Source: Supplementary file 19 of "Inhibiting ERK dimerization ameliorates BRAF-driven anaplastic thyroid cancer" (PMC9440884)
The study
The authors test DEL-22379, a compound described earlier as an inhibitor of ERK dimerization, on four human anaplastic thyroid carcinoma cell lines: 8505c and OCUT2 (BRAF-mutant), CAL62 (K-RAS-mutant) and HTH83 (H-RAS-mutant). The MEK inhibitor U0126 is used for comparison.

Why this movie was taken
It is one representative video from a set covering each cell line with vehicle (DMSO), 1 or 2.5 µM DEL-22379, or 10 µM U0126. The file is not labelled; from file order it is probably CAL62 with 1 µM DEL-22379, but both line and treatment are unsure. A confluent monolayer was kept overnight in 0.2% BSA medium, treated with mitomycin C for 2 h to halt proliferation, scratched to make a cell-free gap, washed, and filmed in medium with 10% serum plus the compound. Single panel, transmitted light, grey scale, no fluorescent marker. 25 frames; the set was recorded for 20–24 h, but frame interval and scale are not given.

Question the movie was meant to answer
How do the cells bordering the scratch behave over time, and how does the cell-free area change under this condition?

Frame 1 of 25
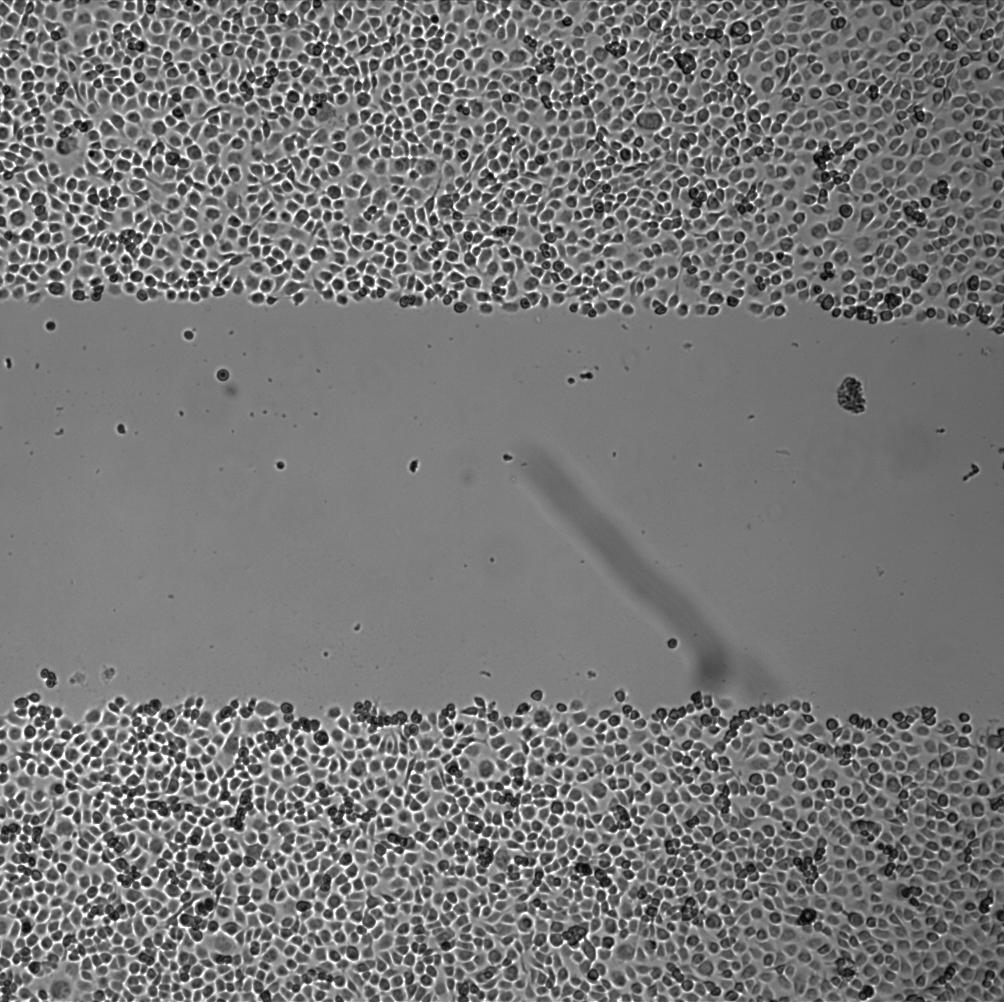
Two sheets of human anaplastic thyroid carcinoma cells face each other across a freshly scraped gap, and the only way to fill it is for cells to move, because mitomycin C has blocked division. In other wounded monolayers, losing neighbours on one side leads border cells to polarise toward the free space: Rac- and Arp2/3-driven actin pushes out a lamellipodium, new integrin adhesions grip the substrate, and myosin II pulls the body forward while followers are drawn along or released from crowding. Serum growth factors feed this through RAS–RAF–MEK–ERK, and ERK promotes adhesion turnover and protrusion. A RAS or BRAF mutation keeps that pathway active, so the assay asks whether motility still depends on it; DEL-22379 is meant to block ERK dimerization, although the treatment in this file is uncertain.

The cells have not yet visibly responded. The sheets are tightly packed with small, polygonal cells, and both margins are nearly straight, with compact or rounded border cells and no broad lamellipodia, as expected soon after scraping. Dark, round cells clustered along the margins and over the sheets are probably loosely attached, damaged or dying. The gap spans about two-fifths of the field and holds only scattered remnants, so any later advance can be measured against this baseline.

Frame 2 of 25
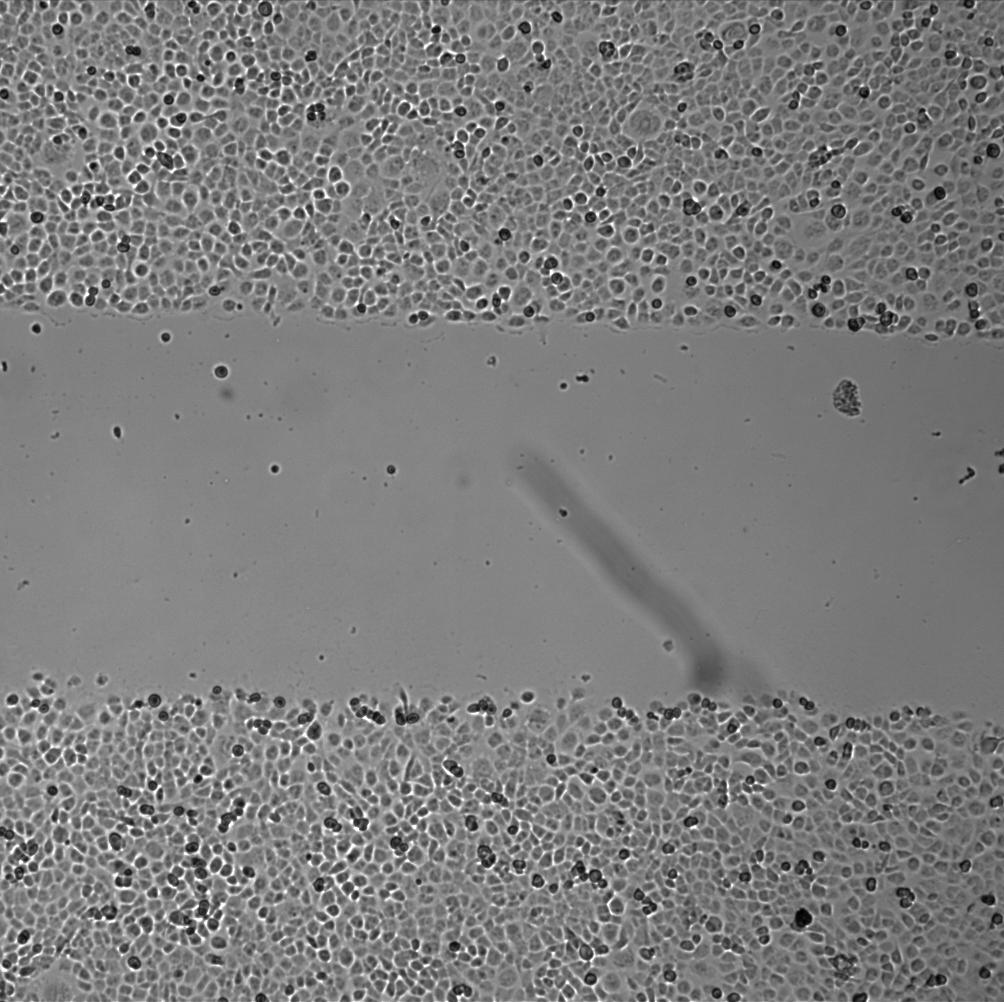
The border cells of both sheets have begun to respond, flattening and edging onto the bare substrate. Each margin has moved in by about half a cell diameter or less relative to fixed debris in the gap, the upper one slightly farther. The upper cells show it most clearly, with a thin, ruffled lamellipodial fringe ahead of their bodies; the lower margin still carries many rounded cells, but flattened cells advance between and beneath them.

Cells deep inside both sheets also look lower and broader, with fainter bright outlines. An inert granular remnant in the gap has paled too, without changing shape, so part of this is a focus change. Any real spreading so far from the wound would more likely be recovery from starvation, washing and handling as 10% serum returns and drives Rac-dependent actin assembly and integrin adhesion than a signal from the lost neighbours. The dark clusters have partly thinned, as some round cells reattach or drift away. Whatever the treatment, it has not prevented early protrusion; sustained migration remains untested.

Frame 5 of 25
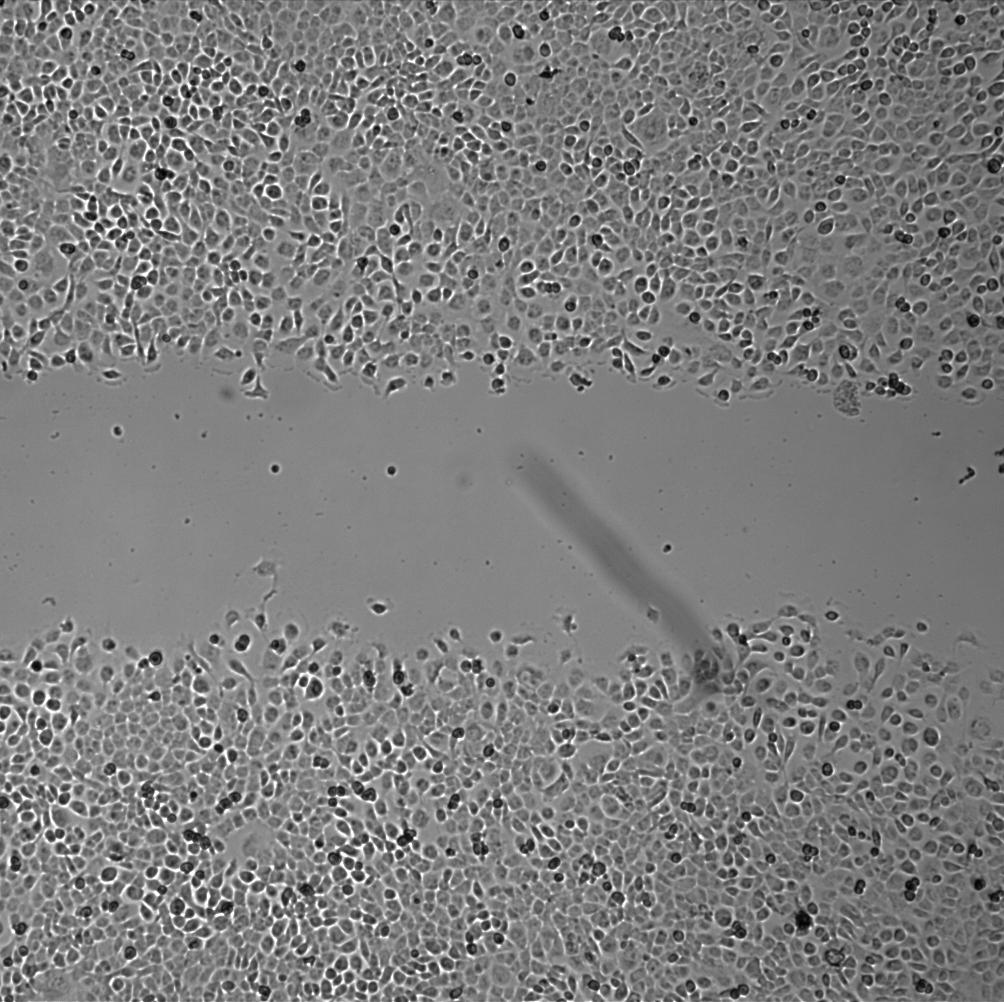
Both sheets have switched from spreading to sustained migration, narrowing the gap by roughly 30% since the last note, with equal advances from each side. The rounded cells on the lower margin have therefore not held it back.

The border cells differ in how tightly they stay together. The upper cells advance mostly as a connected front edged with thin lamellipodia, while several lower cells run ahead singly: one flattened leader trails a long, thin tail that shortens as it moves, and another has come free of the margin. Such tails form when the front advances before rear adhesions let go, and myosin II contraction and adhesion turnover then probably draw them in. The partial scattering fits weak cell–cell adhesion, common in anaplastic carcinoma. Followers several rows back have elongated, many toward the gap, and cells near the lower edge have loosened, so the sheet is supplying migrants.

The treatment has not blocked motility; any slowing would need the DMSO control to judge.

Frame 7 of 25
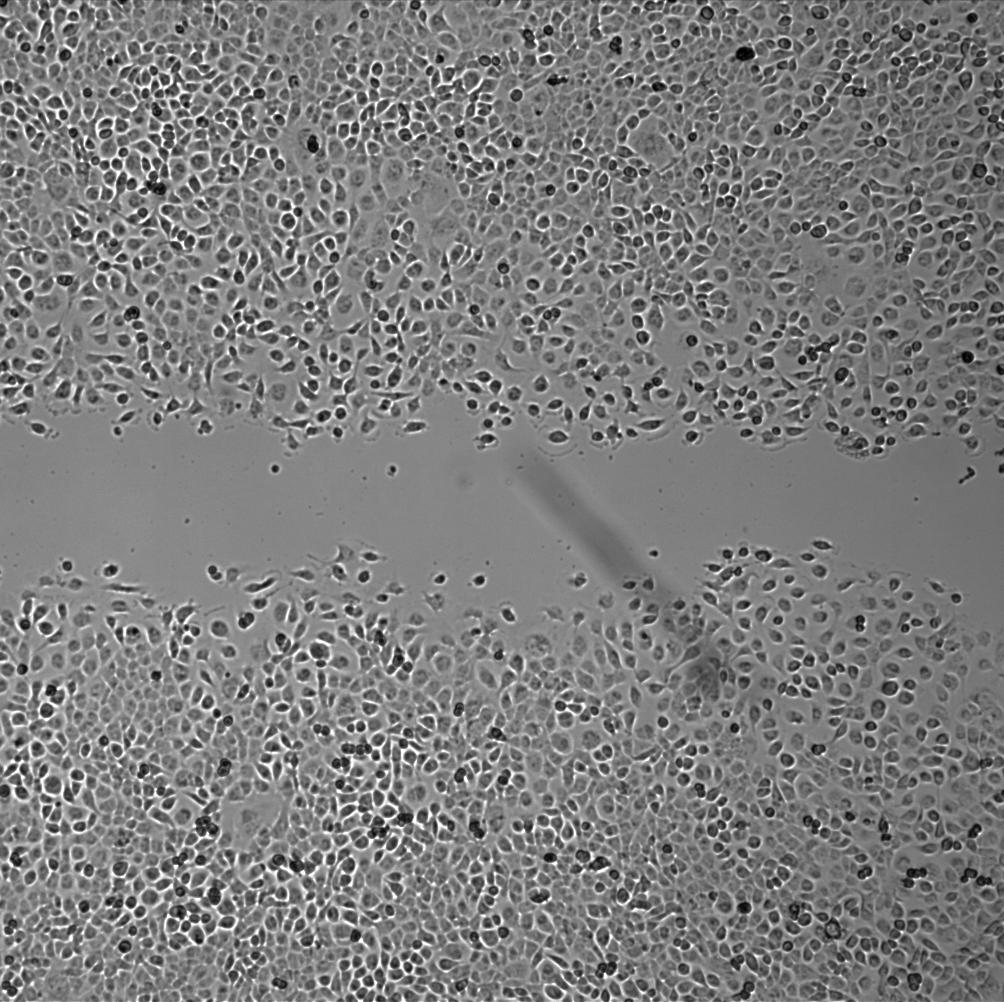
Both sheets are closing the wound faster than before, by roughly a third more per frame, and have shrunk the remaining gap by about two-fifths, to a little over a third of its starting width. The front now pulls away faster than the cells behind can follow: a large, flat cell deep in the lower sheet has moved toward the gap only about half as far as the margin, and one deep in the upper sheet less still, while small remnants in the gap stayed put. Cells near both edges are therefore more widely spaced and spread, so with division blocked, the wound is being filled partly by thinning the sheet.

The upper front has also picked up the large granular remnant that had lain still in the gap. It has moved forward with the margin and a dark nucleated cell body now lies within its outline, so a border cell is probably carrying or engulfing it.

The lower border remains looser. The tailed leader first spread into a crescent, probably a broad lamellipodium still tethered at the rear, but neighbours then drew level, so it did not become a stable guide. Several cells there lie nearly parallel to the margin, suggesting individual wandering, with crowding behind probably biasing it into free space.

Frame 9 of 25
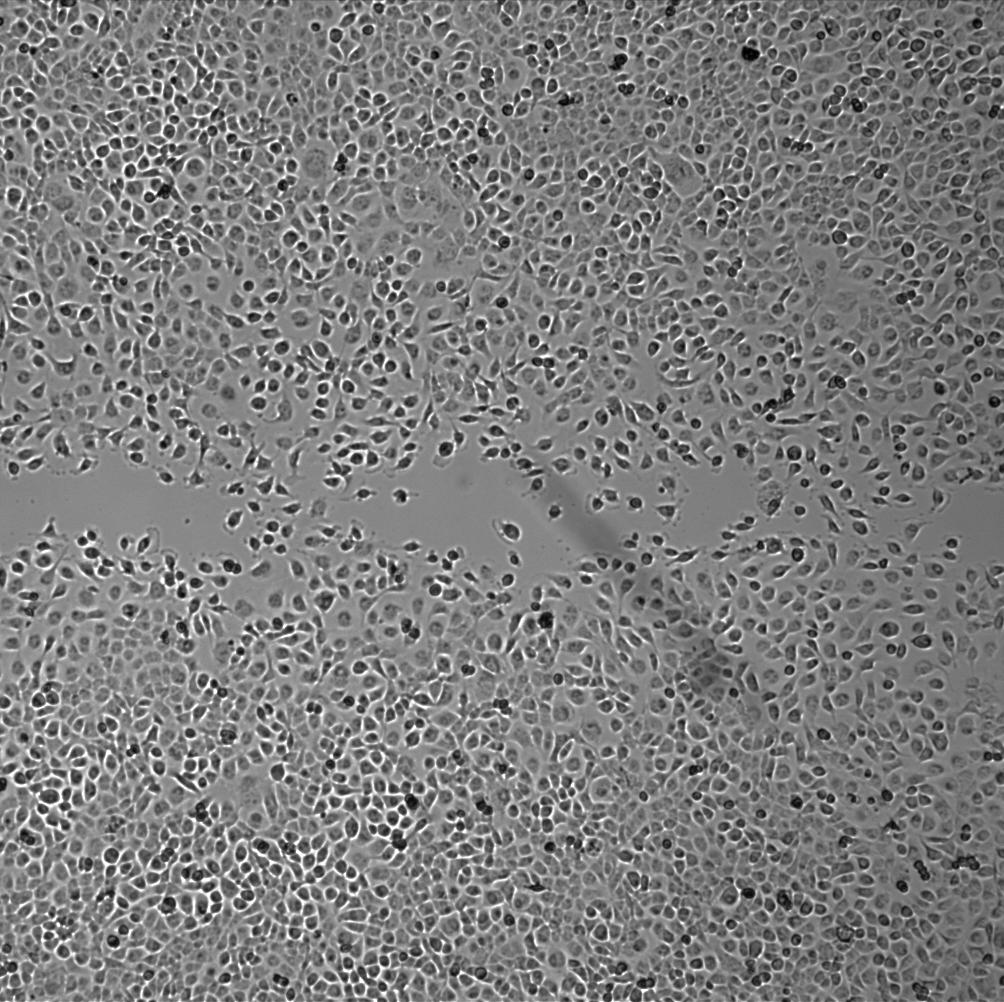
The two sheets are making first contact. Leading cells have met across the gap in at least two places, splitting the wound into separate open pockets; the cell-free area has fallen by about 70% over this interval, and even the clear stretches have lost roughly a third to half of their width. The upper front, cohesive until now, has begun to scatter: spindle-shaped and compact cells ran out singly, so the fronts meet as loose groups of separate cells rather than as joined edges. This strengthens the case for weak cell–cell adhesion.

These migrants do not all head straight across. The cell bearing the granular remnant left the upper margin and moved into the gap, then travelled mainly sideways, with its compact nucleated body inside the granular halo. That suggests individual motility able to carry a load as broad as several neighbours, with closure arising largely because more cells can spread into empty space than return to crowded areas. Large, flat cells deep in the lower sheet still drift toward the wound, so the cells behind continue to follow. Where the fronts touch, cells intermingle without obvious piling up; in other cells, contact inhibition of locomotion slows protrusion there, but it is too early to judge here.

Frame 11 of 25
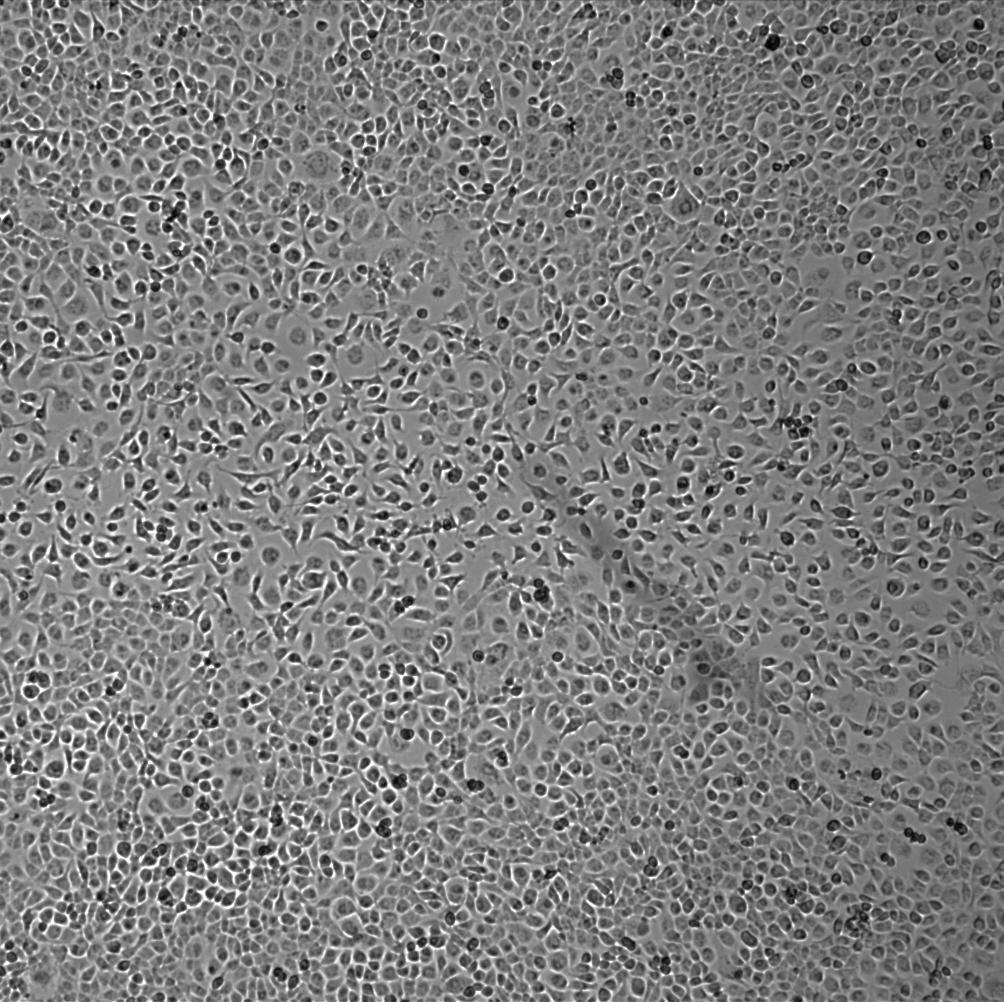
The two populations have now closed the wound: the last open pockets shrank to isolated remnants and then filled, leaving only cell-sized spaces between neighbours, before the midpoint of the recording. Closure did not slow as the fronts met, probably because scattered cells could enter the remaining space from every side.

The cells have covered the gap without yet rebuilding a packed epithelium. Cells in the former wound are spindle-shaped or triangular, loosely spaced and pointing in many directions, many along the old gap, while cells farther back remain small and polygonal. Dark clusters riding on both sheets moved toward the closure line, so the followers are still arriving and spreading the density deficit backward.

The fronts merged without a ridge of piled-up cells, which fits contact inhibition of locomotion but does not prove it. If the compound here is DEL-22379, it did not prevent closure; a partial slowing would show only against DMSO at earlier times, since the gap can no longer report speed.

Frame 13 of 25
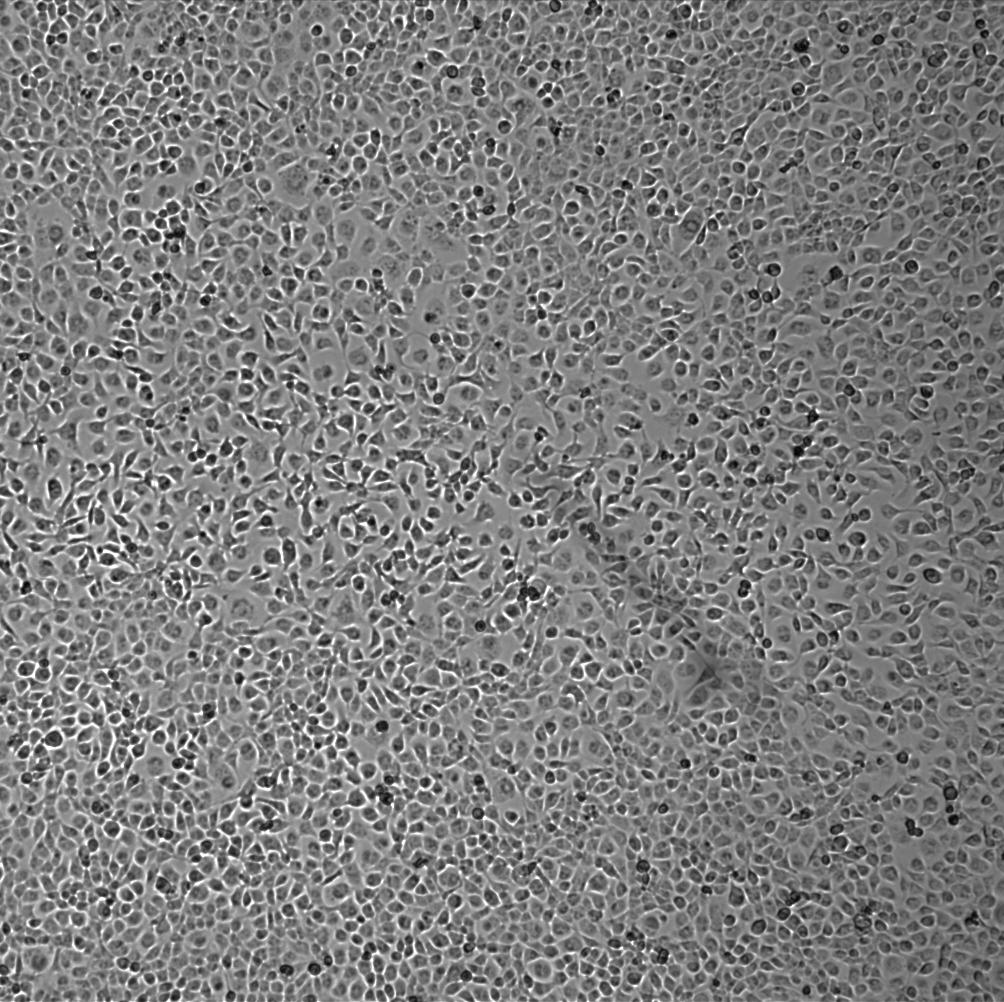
With no edge left to advance, the cells are evening out their density: followers keep arriving and fill the loosely covered scar. Dark clusters and a large granular cell in the upper sheet have shifted a little toward the closure line, as have clusters in the lower sheet, while a cluster near the line itself has hardly moved. The two sides are thus still converging, now more slowly than while the wound was open. Riding clusters may slip, so they trace this flow only roughly.

Cells in the former wound are more crowded and many look shorter and more polygonal, although spindle-shaped cells persist and cell-sized spaces remain. Neighbours probably now limit each cell's lamellipodia, by contact inhibition and simple lack of room, so protrusion no longer stretches cells out. With mitomycin C blocking division, this refilling most likely comes from redistribution rather than new cells. Motility therefore outlasts closure under this condition, but without an open edge it has little overall direction.

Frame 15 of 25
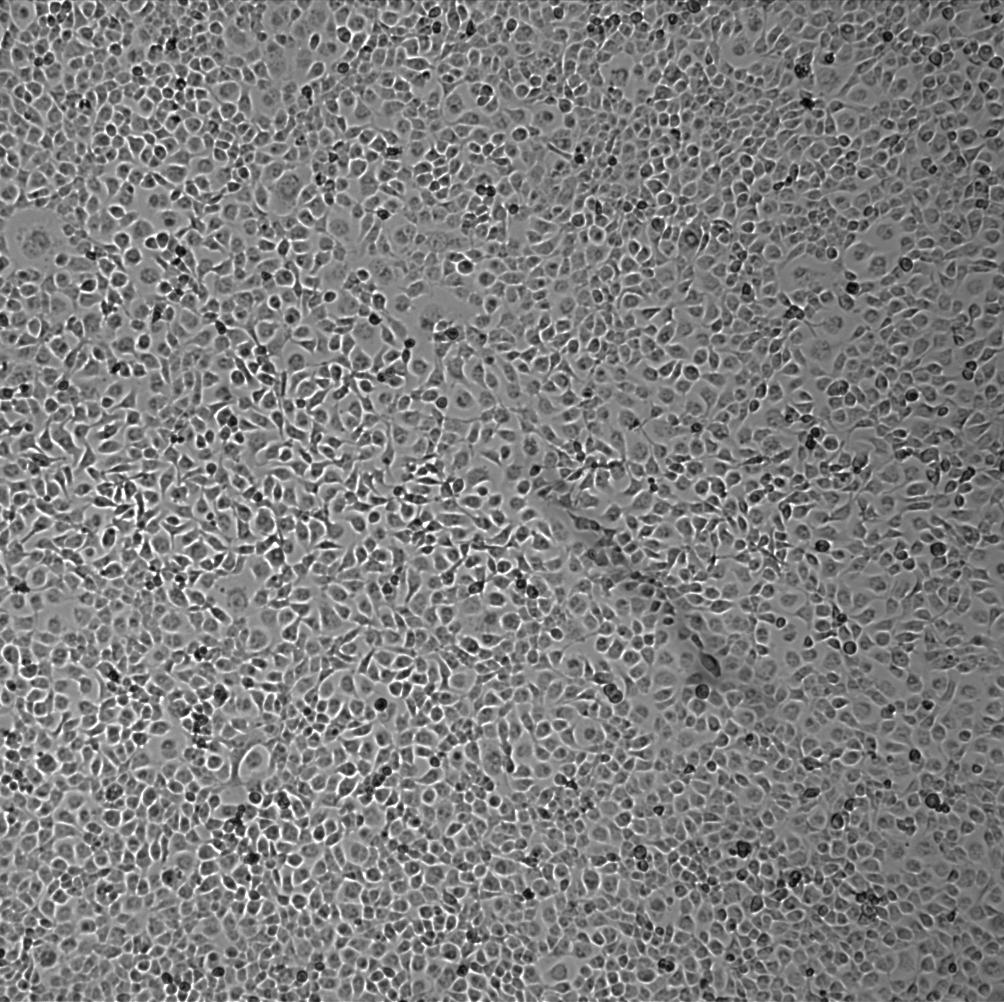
The cells are still redistributing, but with the wound closed this is now mostly local rearrangement plus a weak inward drift. Dark clusters and the large granular cells of the upper sheet have edged toward the closure line and several clusters in the lower sheet have done the same, so the density difference left by closure is probably still relaxing. Former-wound cells are packed closer, yet many remain spindle-shaped and keep changing neighbours, so crowding has restrained motility without stopping it.

The largest cells respond differently to this crowding. One well inside the upper sheet has spread into a broad, round, flat disc around a large nucleus. In the lower sheet two giant cells lie against each other: one is flat and granular, while the other is a compact, bright-rimmed oval that has probably drawn in its edges. The oval's nucleus remains visible, so this looks more like partial retraction than mitotic rounding. Such giant cells are common in anaplastic carcinoma and are often polyploid; mitomycin C can also enlarge arrested cells, but ploidy cannot be read here.

